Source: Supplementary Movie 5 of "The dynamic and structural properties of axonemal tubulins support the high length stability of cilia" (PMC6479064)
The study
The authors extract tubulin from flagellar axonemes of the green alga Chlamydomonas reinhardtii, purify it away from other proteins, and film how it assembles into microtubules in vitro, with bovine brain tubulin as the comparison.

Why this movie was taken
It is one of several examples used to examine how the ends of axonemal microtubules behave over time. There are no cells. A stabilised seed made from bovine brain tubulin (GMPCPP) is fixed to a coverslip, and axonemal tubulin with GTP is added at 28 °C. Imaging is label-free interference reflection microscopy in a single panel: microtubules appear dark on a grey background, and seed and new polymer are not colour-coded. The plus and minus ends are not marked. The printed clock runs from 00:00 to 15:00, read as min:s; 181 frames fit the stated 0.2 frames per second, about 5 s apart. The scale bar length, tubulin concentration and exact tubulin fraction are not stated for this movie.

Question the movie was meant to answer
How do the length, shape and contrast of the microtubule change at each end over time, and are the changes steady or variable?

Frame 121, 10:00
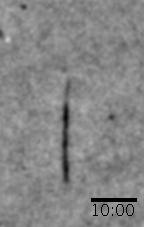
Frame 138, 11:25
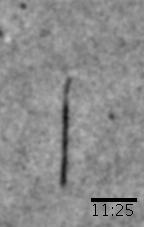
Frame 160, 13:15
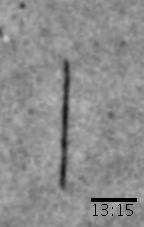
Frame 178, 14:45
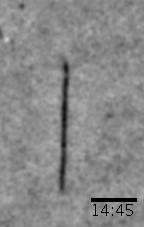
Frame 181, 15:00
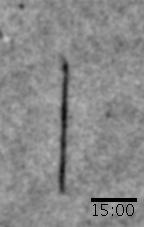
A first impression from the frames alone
Full contrast sweeps along the pale extension far faster than this end normally grows. Seen: after minutes with the dark shaft edge nearly stationary, full contrast covers about two-fifths of a scale bar between 12:05 and 12:25, the bend straightens, and the tip itself does not advance. Over the whole movie this end gained only about one scale bar in 15 min, so the front moved more than ten times faster than its average growth. Inference: this strains my earlier reading of lagging protofilaments simply growing by ordinary subunit addition. Either an existing lateral neighbour greatly speeds addition, protofilaments already present close or pair cooperatively, or a raised segment zips onto the glass. Closing a sheet without adding tubulin would not by itself raise mass per length, so the gain in contrast separates these options.

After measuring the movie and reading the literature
Thin microtubule end fills in rapidly, then extends
On one filmed microtubule, a thin, bent end that had barely changed for minutes darkened from its base outwards about ten times faster than that end had been growing, an event the source paper itself reports and plots; whether new protein was added or raised polymer settled on the glass cannot be settled from this movie.

What caused the darkening is untested: neither protein mass nor height was measured, and there is one event on one microtubule. The event itself is real. For about seven minutes the edge of the dark shaft stood still while a paler, slightly bent extension, about 1.8 µm long by the end, grew beyond it. From frame 146 the pale stretch darkened from its base outward at 2.3 µm/min, faster at first, against 0.19 µm/min for earlier growth of this end. The shaft behind it held steady, which argues against focus or display scaling. Contrast rose from about 0.6 of its final value to a level similar to ordinary new lattice.

The likeliest account is the authors' own: a stable sheet missing some protofilaments is filled by subunits that use the existing wall as a template. The pale stretch begins with a sharp step and does not fade towards its tip, unlike a simply tilted tube. It is not perfectly flat, however, and an arched tube remains possible. A similar front appears in one of four other axonemal movies opened, in saturated fluorescence that also depends on height. The first reader thought the speed strained ordinary addition. It need not: adding five protofilaments requires about 24 dimers per second, well under the gross arrival rate of about 348 per second that the paper derives from growth fluctuations. This is arithmetic on an assumed contrast-mass relation.

There is a second half. During the sweep the tip dimmed and seemed to shorten; then, in one frame, it became dark and 0.7 µm longer as a faint bright spot beyond it disappeared. The opposite end showed a spot and then a jump at frame 117. Bright signal is what lifted polymer should give in this optics, so part of each jump may be polymer landing. The wider evidence is weak: a bright signal preceded 5 of 8 retained steps in movies 1, 3, 5 and 12, was missing from 3, and was also present for long stretches, including at bovine ends, without a step. I therefore claim no general rule.

The sweep is the stated subject of the movie and is arrowed in Figure 4f. Faster catching-up of stalled protofilaments is described elsewhere with CLASP or stabilising drugs, and a reviewer raised out-of-plane bending. What remains is a front speed and a modest caution: measure height before counting the terminal jump as growth.

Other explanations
Raised or arched complete tube settling onto the glass for the whole sweep (about 25%): for, a wholly bright segment in movie 1 shows that contrast can invert here (height as the cause is established optics, not measured), the uneven plateau, and a zipping front would also run base to tip; against, the sharp step at the junction and no fall towards the tip.
Pre-formed protofilaments closing or pairing without new tubulin (about 5%): would straighten the end but should not raise mass per length; contrast rises about 1.5-1.8-fold.
Faster arrival of subunits (about 4%): possible, not required by the rate check; concentration dependence is untested.
Focus, drift or display scaling (about 1%): shaft rows 107-122 hold and the reference dot moves under 1 px through frames 145-157.
For frame 152, genuine burst growth (about 50%): 0.7 µm in 5 s or less, over 200 dimers/s for a complete lattice (inference), below the paper's gross arrival figure, so not excluded.

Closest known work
Nearest: PMC6479064 (source; Results, Discussion and searched Methods passages opened): same event on the same microtubule, same templating explanation. Left as new: only the front speed, the two-phase description and the height caveat for the terminal jump.
PMC6035287 (opened, passages): CLASP stabilises incomplete ends; dimmer, often curled lattice between leading and lagging comets, then repair. Same lagging-protofilament repair; differs by CLASP/EB3 and fluorescence.
PMC8713758 (opened, passages): a faster 'catching-up' rear comet forms when stalled protofilaments regrow. Same kinetics; differs by drugs and EB3.
PMC11451753 (opened, passages): IRM/TIRF method; the word search returned nothing on height contrast.
PMC9064298 (abstract opening only): IRM measurement of growth and fluctuations.

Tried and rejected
Narrowed on rechecking: my earlier statement that bright caps accompany steps in movies 1, 3 and 12; the count is 5 of 8 with poor specificity.
Automatic tip tracking gave false steps in this movie (frames 108, 122, 129, 131, 133: threshold near the dim contrast), a flush artefact in movie 1 (153, 155), and two detections in movie 12 (79, 101) that coincide with one-frame dark lines in the kymograph. High bovine scores may come from neighbouring structure or the reference frames; not resolved, so there is no clean control rate for caps.
Bright maximum without static background subtraction was noisy; replaced in a check. First edge script failed on an index, rerun in a check. Movie 10 green is saturated, so its gain was not quantified. The full-contrast edge after frame 150 scatters (rows 64-88), so speed was taken from row crossings instead.
Tests not possible here: same-microtubule fluorescence mass, height, tubulin-concentration dependence.

